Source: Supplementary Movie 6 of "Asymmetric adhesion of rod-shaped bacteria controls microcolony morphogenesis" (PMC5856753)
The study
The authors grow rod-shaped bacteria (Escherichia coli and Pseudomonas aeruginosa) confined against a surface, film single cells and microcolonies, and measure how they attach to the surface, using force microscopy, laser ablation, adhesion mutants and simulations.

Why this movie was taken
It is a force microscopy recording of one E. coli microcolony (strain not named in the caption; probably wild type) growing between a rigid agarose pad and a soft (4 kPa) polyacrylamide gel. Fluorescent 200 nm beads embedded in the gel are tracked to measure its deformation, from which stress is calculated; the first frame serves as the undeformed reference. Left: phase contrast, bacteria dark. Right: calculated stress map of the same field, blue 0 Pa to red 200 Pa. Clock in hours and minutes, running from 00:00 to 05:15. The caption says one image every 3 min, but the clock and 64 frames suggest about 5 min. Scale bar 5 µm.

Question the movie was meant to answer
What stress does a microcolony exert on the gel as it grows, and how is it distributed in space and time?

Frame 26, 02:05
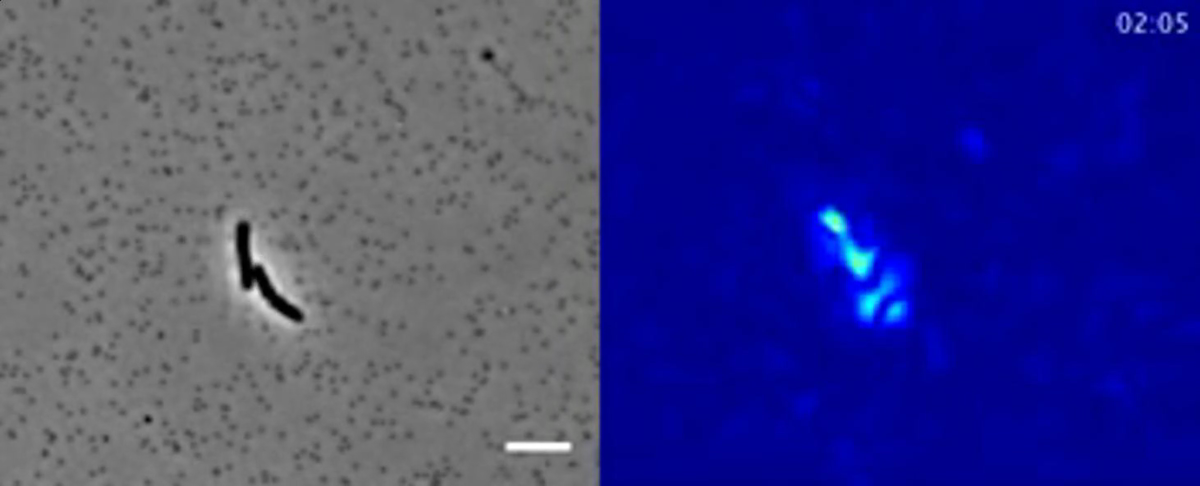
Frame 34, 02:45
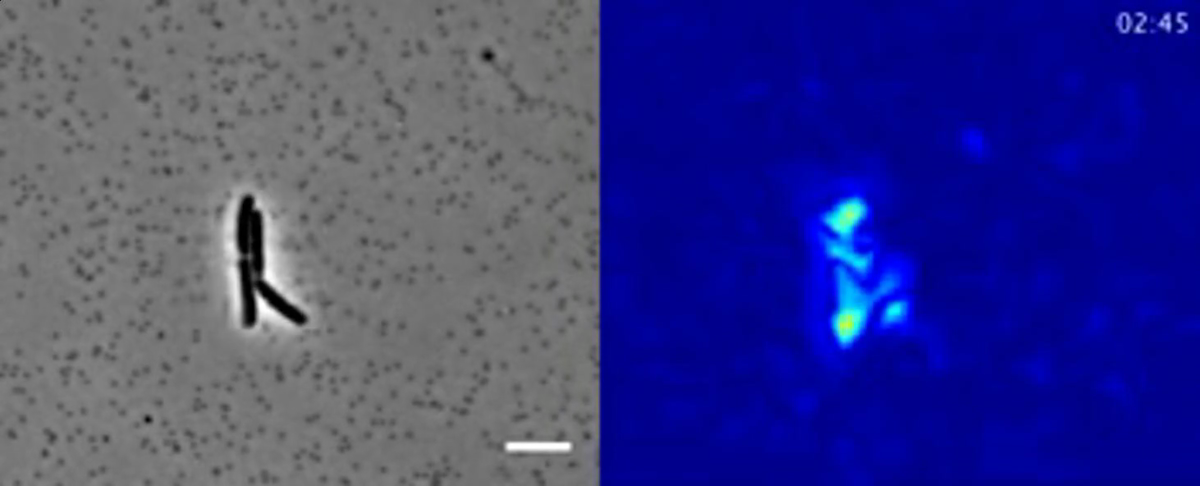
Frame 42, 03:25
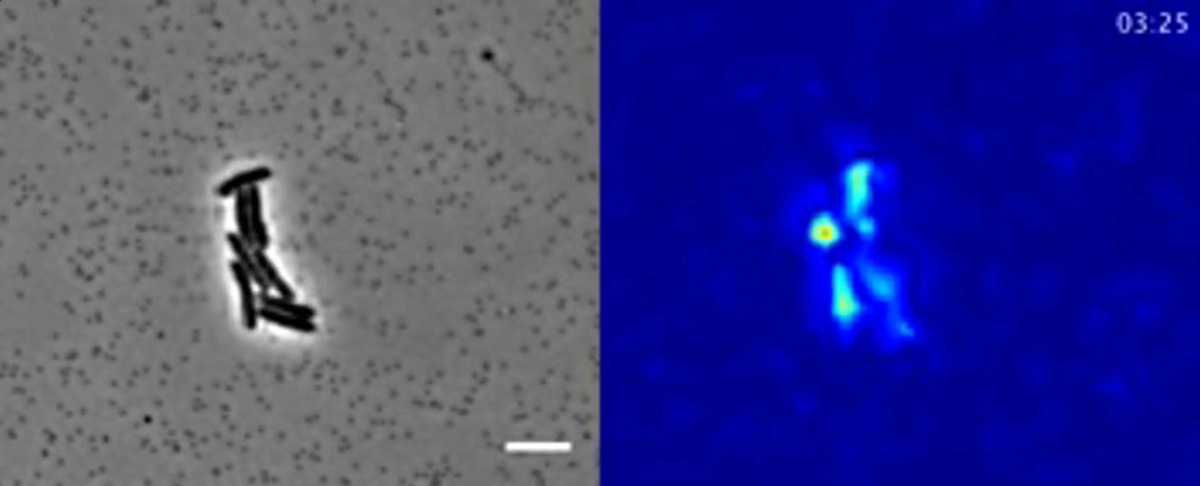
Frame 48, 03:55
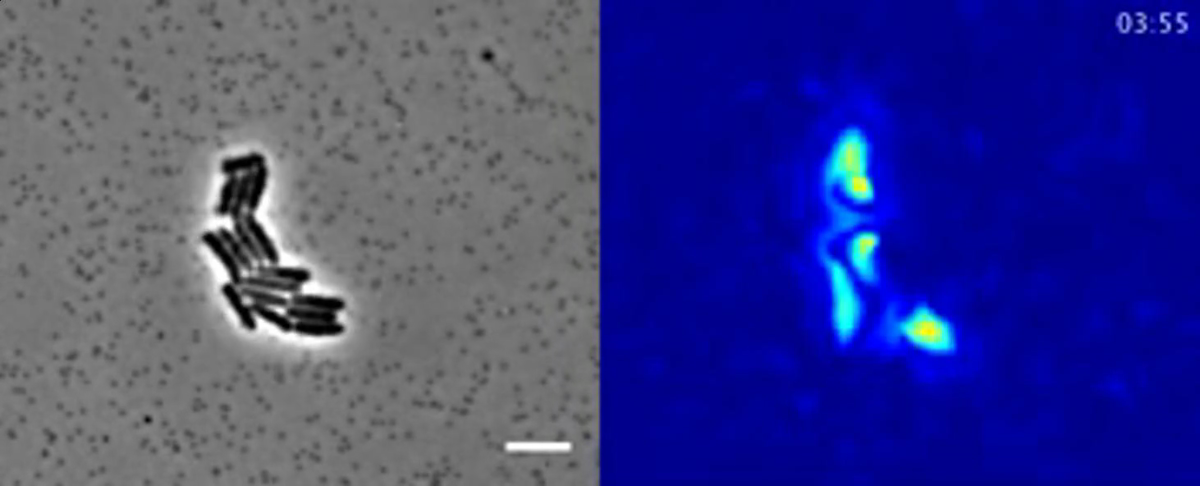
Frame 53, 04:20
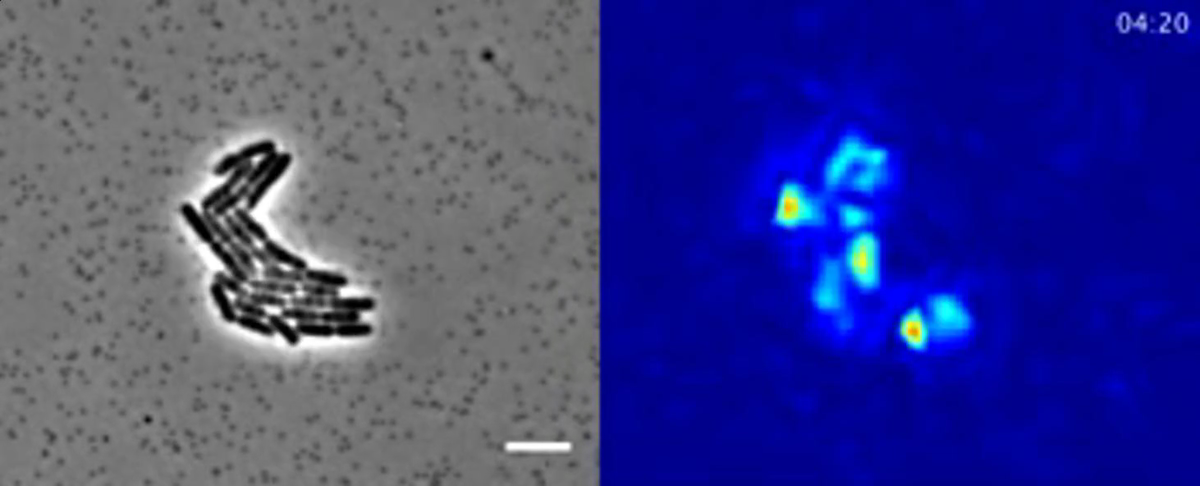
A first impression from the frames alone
A moderate interior load stays near the first division site for about three hours and becomes the hinge of the bend. Seen: a focus forms where the first daughters' new poles overlap at 02:05 and stays within about 0.5 µm until about 03:15. It fades around 03:25-03:35. From about 03:45 a focus of roughly 80-130 Pa stands about 1 µm away and remains, changing shape, until it weakens at 05:15. The second phase starts before the 'older' lower-right focus and lasts about as long or longer, so that focus is not the only steady one. Inference: the colony centre moves least, so contacts there can hold while arms swing around them; this could act as a pivot for the folding into an L and C. A force balance against the outward-pushing rim would also load the centre.

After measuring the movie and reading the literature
One gel spot pulled one way three hours
Under the one E. coli microcolony measured, the spot where the first two daughter cells overlapped stays loaded and pulled in nearly the same direction for over three hours, while the cells above it appear to move on, and it does not behave like a hinge for the colony's bend.

Three tests are missing: raw bead tracks, single-cell tracking at the site, and other colonies. The mechanism is untested and everything here is one colony.

When the founder's two daughters slid past each other at 02:05, a load appeared on the gel beneath their overlapping new poles. Converted back to pascals, it is a peak in 16 of 16 frames from 26 to 41, stationary to about 0.1 µm and averaging 74 Pa. It weakened around 03:25-03:40, strengthened about 1.6 µm away, and by 04:10 was back within 0.3 µm of its first position at about 100 Pa. The reader's two phases are real, though the weak interval never reached background. Of 310 often-loaded lattice points, five adjoining ones, all here, exceeded 30 Pa in 39 of 39 frames.

Movie 7 gives force arrows for the same colony. At the site they point up and right: 38±7° in phase 1, 31° in the fade, 34±8° in phase 2. Frame 26 is an exception at 86°, and 1.6 µm away the direction changes greatly. Optical flow suggests that the first cells stay through phase 1, are 0.7-1.3 µm off by frame 45 and mostly over 4 µm off by frames 53-55. The local cell axis turns from about 90° to 150°. At least one exchange of cells is therefore indicated, not proven.

The hinge is not supported. The bend's vertex lies 2.1-4.5 µm away in frames 28-52, and the arm angle stays near 100° from frame 34 to 50 while the focus fades and returns. Cells there moved at ordinary speed in phase 1 and somewhat slower than most in phase 2, partly because they were central. My preferred reading, an inference, is that successive contacts are dragged the same way as a narrow colony pulls the gel outward. Against it, local cell motion does not match the stress direction frame by frame.

A measurement rival is strong. Peaks lie nearer to visible beads than chance, and the field is interpolated and referenced to frame 1. One faulty bead could imitate a fixed position and direction. Recovery of other points argues against a generally plastic gel, but not against one bead.

The source paper shows an interior focus with similar arrows at one time in Fig. 3a and describes foci as dynamic. What is left as new is the persistence, direction and apparent cell exchange. The simulation's foci at the first overlap do not last. Limited searches found no match.

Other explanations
1. BEAD PINNING OR RESIDUAL BEAD/GEL DISPLACEMENT (about 33%). For: stress peaks lie closer to visible beads than chance (median 5.8 px; null 9.7, interval 7.4-11.1). The field is interpolated on a 510 nm lattice and referenced to frame 1. Many foci are stationary to 0.1-0.3 µm, so 'within 0.5 µm' is common in these maps. One misplaced bead would give a constant direction. Against: no bead was detected at the first site (nearest 20-24 px), but the founder area was excluded, so this is weak. Magnitude varies from 33 Pa up to about 127 Pa peak. Other loaded points relax to a median 0.22 of peak, so the gel is not generally plastic.

2. HINGE OF THE BEND (about 7%). For: in phase 2 cells there are slower than most (mean 29th percentile), and the two-arm vertex is 1.2 µm away at frame 26. Against: phase-1 speed is the 53rd percentile, with bursts of 3-5 µm/h; compared with pixels at equal radius the phase-2 slowness is only the 35th percentile. The vertex is 2.1-4.5 µm away in frames 28-52. The arm angle is already 93-106° in frames 34-50, through the fade and return (fit invalid after about frame 52).

3. CENTRAL REACTION BALANCING THE RIM (about 10%). One sideways direction is compatible with it or with a local outward tug. Arrow sums leave an 18% residual, so balance cannot be tested.

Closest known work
PMC5856753 (source; opened) is nearest: same colony, discrete foci, polar adhesion, load that rises and drops with pole motion, one map with the interior focus. Left as new: persistence followed by gel position, its direction over time, and the apparent exchange of cells above it, in one colony.

PMC9802340 (opened): traction under Serratia colonies; transient hot spots near the edge and a steady inward bead motion over hours. Shared: steady against transient load. Different: scale of 20 µm and more, inward direction, no single cells.

PMC3498271 (opened): E. coli O157:H7 daughters slide side by side; balance of expansion and adhesion argued; no force map.

PMC7556879 (opening only): biofilms deform soft hydrogels.

Four searches of open papers found no match; coverage is limited.

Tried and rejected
Hinge: vertex distance, arm angle, speed and material tests came out against it. Drift: at most 0.4 px. Contrast change at frames 13-16 predates the finding. General plastic gel: other points relax to a median 0.22 of peak. Stress-speed anticorrelation: near zero, no support. Flow direction matching stress direction: not seen. Affine stationary point: wanders, not usable as evidence. Peak quantisation to a lattice: no strong pitch between 5 and 14 px. Arrow reading relies on an assumed length scale whose score favours short lengths; directions at the site change little between scales 0.75 and 0.9 except in single frames such as 40. Movie 1 was opened but not analysed, as it carries no force map.

